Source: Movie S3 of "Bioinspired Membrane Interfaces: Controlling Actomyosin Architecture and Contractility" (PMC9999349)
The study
The authors build a cell-free minimal actin cortex on glass. Pre-polymerized actin filaments are attached to a flat supported lipid bilayer by the linker protein ezrin (active mutant T567D), which binds the lipid PtdIns[4,5]P2. They vary PtdIns[4,5]P2 and the negatively charged lipid phosphatidylserine (POPS), add myosin II motors, and compare how networks respond.

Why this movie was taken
It is one of three example movies of networks after myosin II addition. Actin (ATTO 594) is magenta; bipolar filaments of rabbit skeletal muscle myosin II (DyLight 488, 0.4 µM) are green; overlap looks whitish. ATP is 0.1 mM with a regeneration system. The bilayer composition for this movie is not stated in the text available. Dual-colour TIRF, 100x objective, one merged panel. The printed clock runs from -15 to 733 s, about 1.7 s per frame if evenly spaced; zero is probably the initial myosin binding, as in the paper's figure. Scale bar 20 µm.

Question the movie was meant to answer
Does the actin network change after myosin II is added, and if so how, when and where in the field?

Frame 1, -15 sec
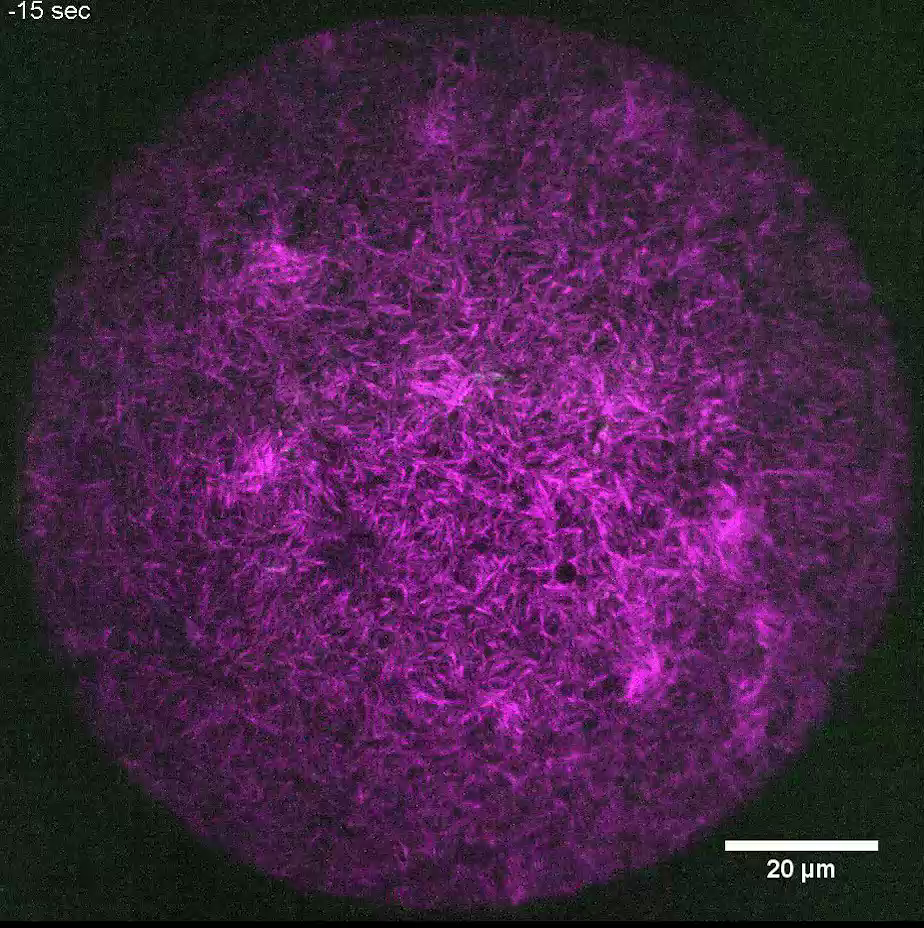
This is a cell cortex stripped to a few parts: actin filaments lie on a fluid lipid bilayer, held by active ezrin, which grips PtdIns[4,5]P2 at one end and F-actin at the other. In cells, such linkers couple cortical tension to the membrane. Here nothing is supplied to nucleate actin or regulate the motors, so network behaviour should depend mainly on filament density and overlap, on how firmly ezrin pins the filaments, and on motor force. Skeletal myosin II assembles into bipolar filaments whose heads use ATP to walk toward actin barbed ends. By bridging filaments of differing polarity, they can slide, buckle or break them, and can gather them into clusters if the network is connected enough to transmit force and the anchors drag or let go. The experiment asks which outcome wins.

At -15 s the network appears essentially unloaded. Short filaments or thin bundles a few micrometres long cover the membrane in many orientations, with local alignment and several denser patches, but no asters or cleared zones. Myosin signal is almost absent; a few faint streaks near the central dense patch may be the first motors. The small round actin-free spot is probably a bilayer defect, and the dimmer periphery probably reflects uneven illumination.

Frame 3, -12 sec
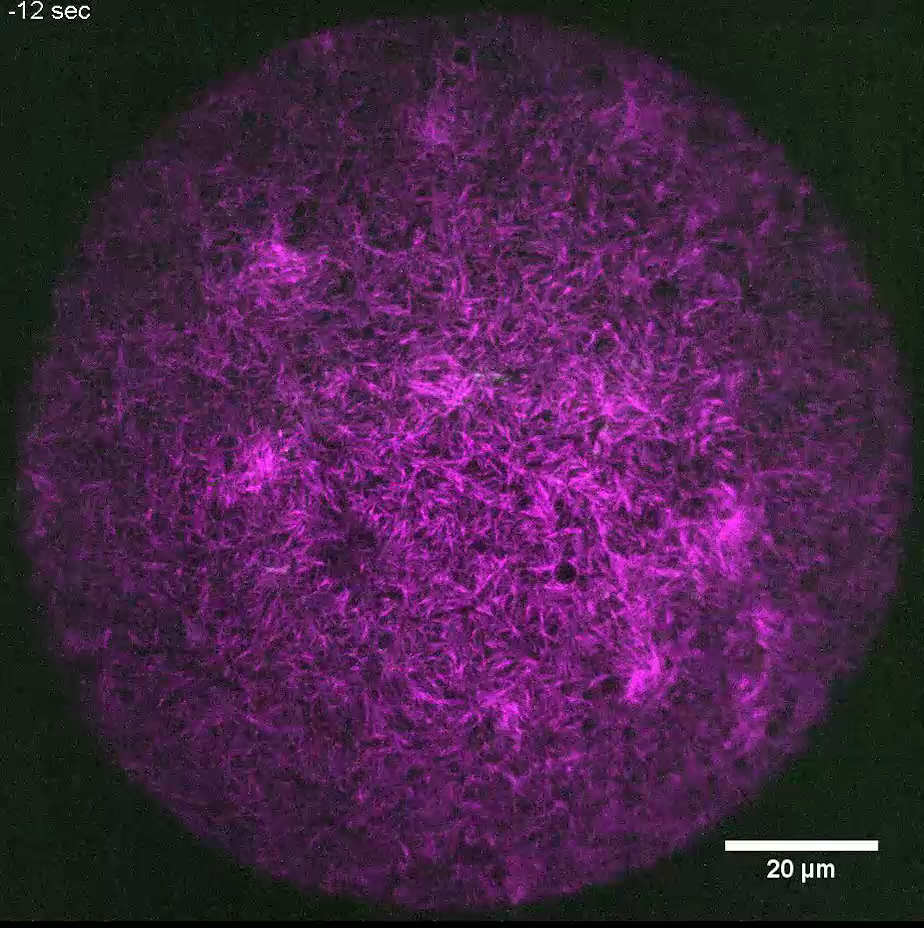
The cortex is still at rest: over these three seconds the ezrin-held actin keeps its arrangement. The dense patches, the actin-free spot and the recognisable bundles stay in place, and the slight changes in filament sharpness are no larger than frame-to-frame noise. Actin is therefore not drifting or flowing measurably before motor loading, which suggests that ezrin anchoring and filament crowding hold it on the fluid bilayer. This gives a baseline against which later displacement can be attributed to myosin.

The few faint streaks in the myosin channel, beside the central dense patch and further out near the dim actin-poor area, persist in the same places, so they are fixed to the surface rather than diffusing past. Overall myosin signal is not rising, so they need not be working motors: a few early bound filaments, small fluorescent aggregates or actin signal leaking into this channel would all look alike. Whatever they are, they do not move or deform the network.

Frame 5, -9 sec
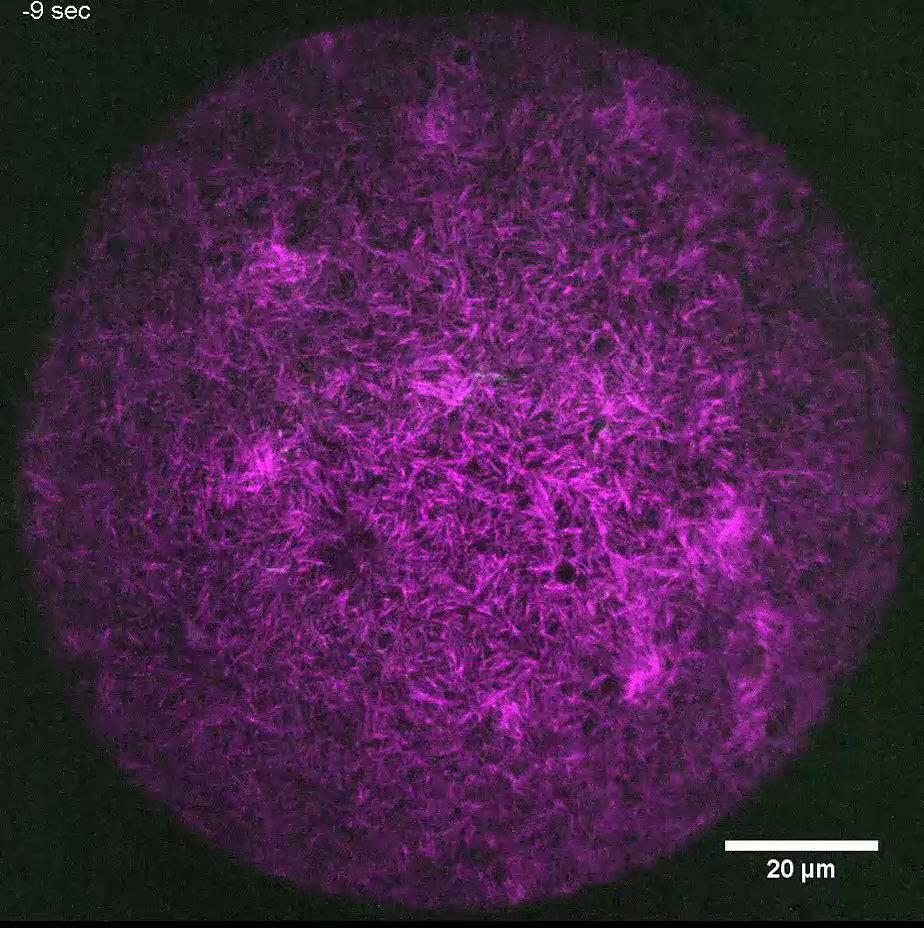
The cortex did not visibly change over these three seconds: the ezrin-held actin keeps its dense patches, its bundles and the actin-free spot in place, and the small differences in filament sharpness come and go like frame-to-frame noise. The quiet baseline now spans about six seconds, with no sign of directed flow, contraction or filament loss. That is still too short to rule out slow drift or exchange of individual ezrin links.

Myosin has not begun to accumulate either, and its signal across the network is as low as at the start. The same few faint streaks stay beside the central dense patch and near the actin-poor area, and another weak one, between the central patch and the dense actin toward the right edge, was already there at -12 s. Their immobility fits attachment without productive sliding, but also aggregates or signal leaking from actin. Most of the added myosin has probably not yet reached the membrane.

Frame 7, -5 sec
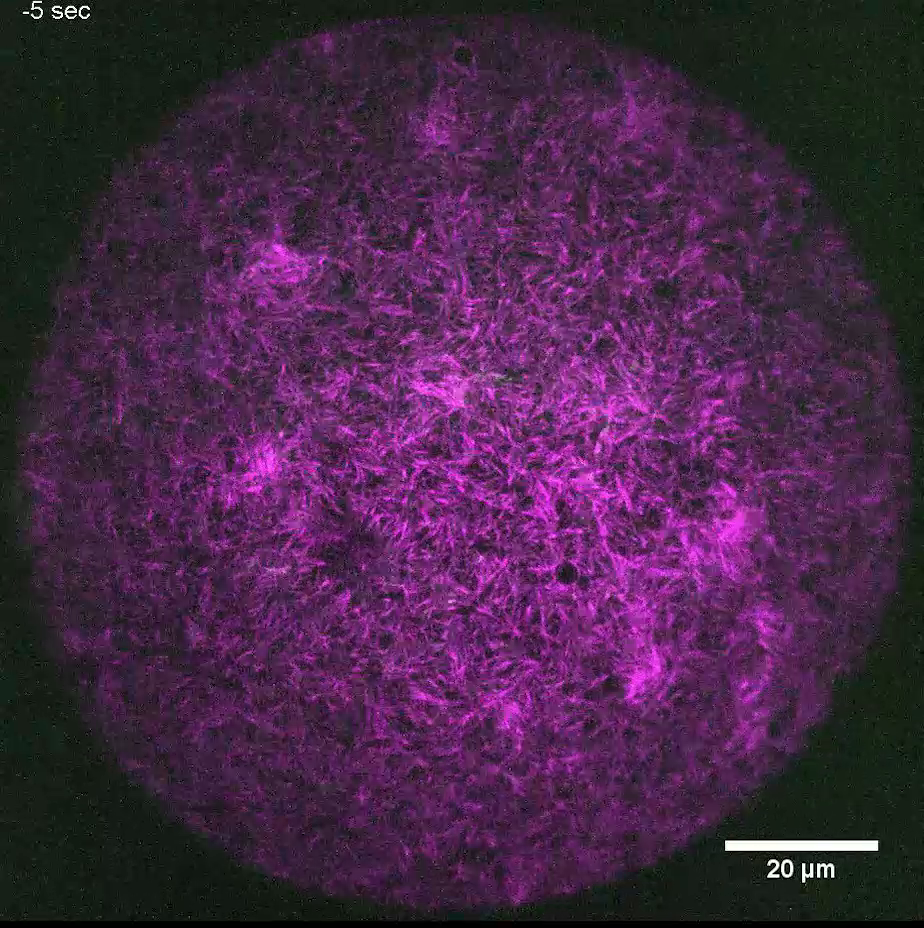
Myosin II has started to arrive. Its signal, flat until -9 s, begins to rise at -7 s and by -5 s has climbed across the whole lit field, by roughly a quarter over the resting level in the centre. The rise is mostly a fine haze that does not yet pick out individual filaments. The actin-free spot gains only about a third as much as the actin around it, which fits motors beginning to collect at the network, though myosin still in solution near the membrane probably adds to it. The earlier streaks hold their positions, and a short faint streak appears beside the dim actin-poor area, possibly a newly landed bipolar filament.

The cortex itself has not been rearranged on a scale that can be trusted. Dense patches and the actin-free spot stay put, so there is no drift or contraction. Some bundles, including an oblique one to the left of the spot, are harder to recognise and the central patch looks softer. That could be the first sliding between ezrin anchors, but overlying myosin signal and image compression would also blur fine texture.

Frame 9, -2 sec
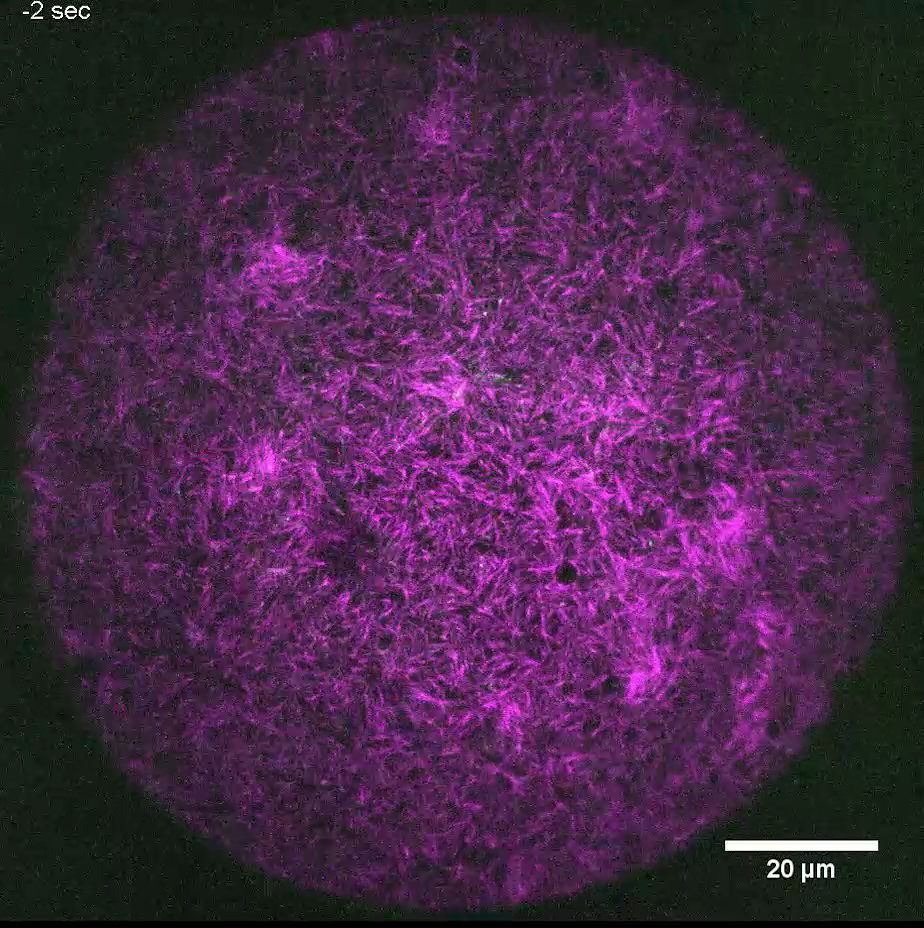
Myosin II keeps loading onto the cortex. The diffuse signal has risen further since -5 s, and by -2 s several small, bright puncta stand out on the actin: a few just above the central dense patch, one to the right of the actin-free spot, and others scattered toward the left. They are probably individual bipolar filaments or small clusters landing from solution. On the scale of single bundles the added signal is as strong over sparse actin as over dense actin, which suggests that arrival rather than a shortage of binding sites limits loading. Since the puncta have only just appeared, stable binding is not yet shown. The older streak beside the central patch persists.

The actin still shows no contraction or flow: dense patches and the actin-free spot hold position, and the central patch keeps its outline. The fine filament texture is changing slightly faster than at rest. That may be small-scale sliding under the first motors, or only the new myosin signal overlying actin. The motors present cannot yet collectively overcome the ezrin anchors.

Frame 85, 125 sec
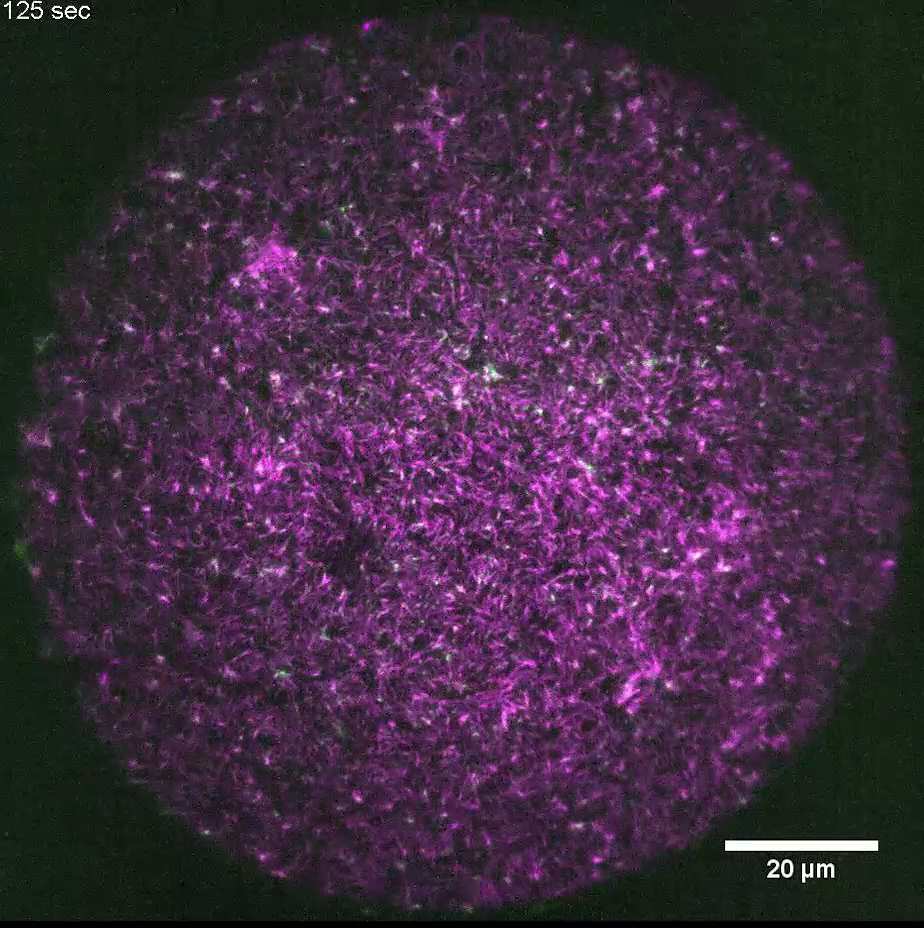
Myosin II has loaded onto the cortex and remodelled it locally, without pulling it together as a whole. Actin texture changes fastest in the first minute after motor arrival. Long, overlapping bundles give way to shorter pieces and compact foci about a micrometre or two across, many carrying myosin; the number of distinct actin foci roughly triples. Motors probably slid filaments of mixed polarity inward while ezrin links slipped or released. Severing is less certain: in another minimal cortex, myosin broke and gathered actin only at 1 µM ATP or less and did neither at 100 µM, the level used here (PMC3545444). The foci stand out most in the sparser outer network, where weak connectivity probably limits how far each cluster can gather actin; the centre keeps a finer mesh.

The dense patch toward the lower right starts to coil by about 33 s and by 83 s is a curled hook, now covering about a third less area. The upper-left patch is slightly more compact and the central patch has broken into myosin-rich foci. Filaments first lined the rim of the round actin-free spot, about 3 µm wide, then bowed across it between about 60 and 90 s. The actin-poor area persists. The dimmer actin could mean filament loss or bleaching.

From 111 to 125 s the foci barely move, so change has slowed, though this is too short to call arrest.

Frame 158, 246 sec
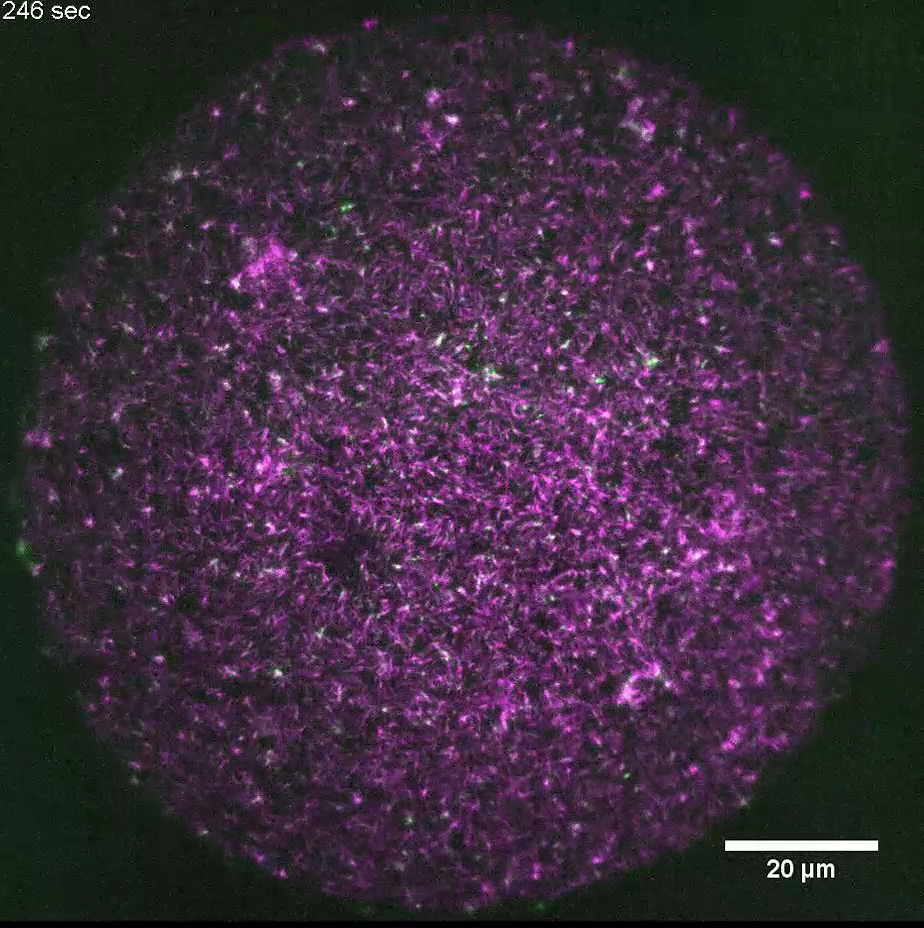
The cortex keeps remodelling slowly, creeping rather than stopped. The central mesh, which had still held longer, overlapping bundles, now consists mostly of short pieces and small foci separated by more actin-poor gaps, and the long arcs below the centre have broken up. Myosin probably keeps sliding filaments together locally, perhaps breaking some, which removes the connections needed to pull over longer distances.

The curled hook toward the lower right, already formed at 125 s, tightens a little and opens into a clear loop, with more myosin along it. In the dense patch at the right, actin draws apart around an actin-poor hole, leaving a ring roughly 4 µm across. The loose cluster near the top has condensed into separate foci, one of them now rich in myosin. Myosin puncta above the centre are more prominent.

The upper-left patch, the actin-poor area and many foci stay in place, so contraction remains local, probably limited by ezrin anchoring and poor connectivity. Over the last 13 s almost nothing moves, consistent with slow creep. Dimmer actin could again be bleaching or filament loss.

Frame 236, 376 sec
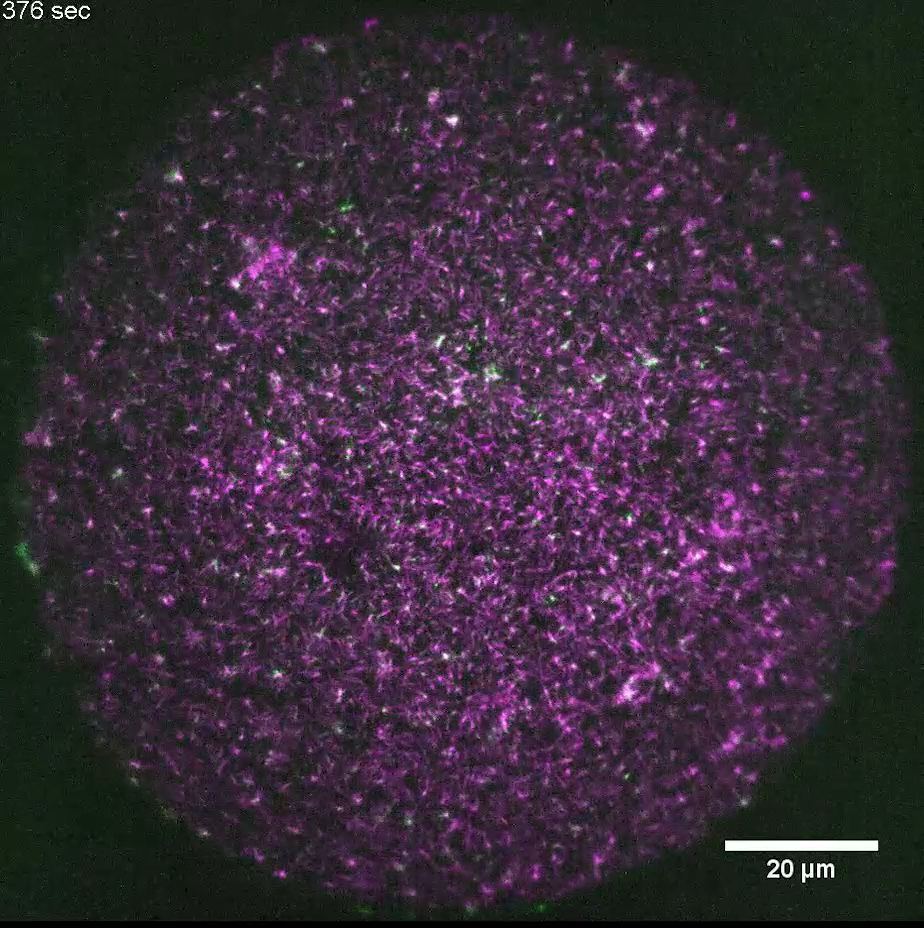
The cortex has settled into a slow, strongly local regime: over these 130 s it rearranges less than it did before 246 s, and no contraction develops across the field. The central mesh breaks further into short pieces and compact specks with more actin-poor gaps, so myosin probably still slides filaments wherever they overlap. Each lost overlap leaves less continuous network to carry force, which would explain the slowing, though spent or stalled motors could contribute.

Near the top, the loose actin beside a myosin-bearing focus has faded while the focus stays bright, suggesting that it was gathered in or lost. The curled bundle toward the lower right holds its place and becomes slightly more compact as the actin around it dims. The upper-left patch keeps its size.

Most myosin clusters above the centre stay where they were, with a few new specks among the central actin, so motors remain bound and probably held by anchored filaments. Overall actin dimming again does not separate bleaching from detachment. During the last 13 s, movement is negligible.

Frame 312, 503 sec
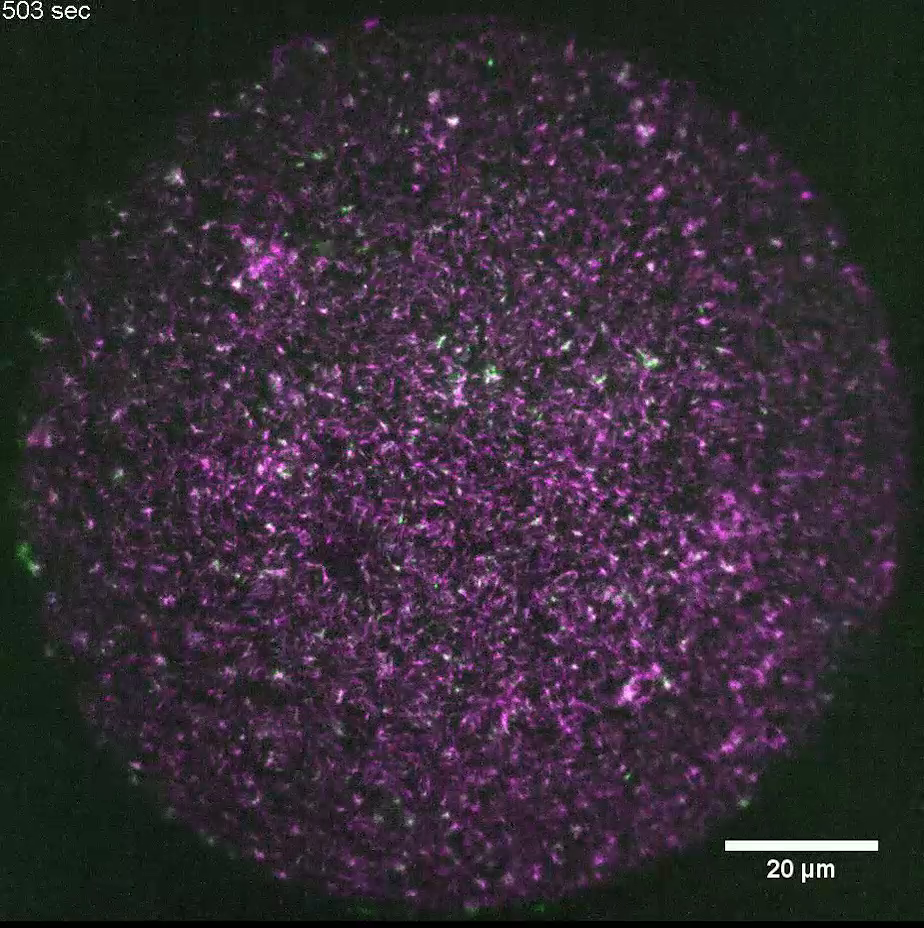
The cortex keeps coarsening slowly in place: over these 127 s the central mesh thins further into separate short pieces and specks with wider actin-poor gaps, still with no flow toward a common centre. Myosin probably still slides filaments at the remaining overlaps, while force cannot travel beyond a few micrometres. The overall dimming probably includes bleaching, but the wider gaps suggest some real gathering or loss of actin.

Motors still act or land locally. The curled bundle toward the lower right keeps the open loop it had at 376 s, but the myosin spot at its end brightens strongly between about 440 and 465 s and stays bright, with only a small gain in actin. Myosin has therefore bound or collected there, in a short burst rather than by slow growth. The myosin clusters above the centre hold position and stand out more against the fading actin, and a few new puncta appear near the top, so some motors are probably still landing.

The upper-left patch draws into a smaller core without leaving its place, and most foci stay put, consistent with anchored, poorly connected remnants. Over the last 13 s nothing moves measurably.

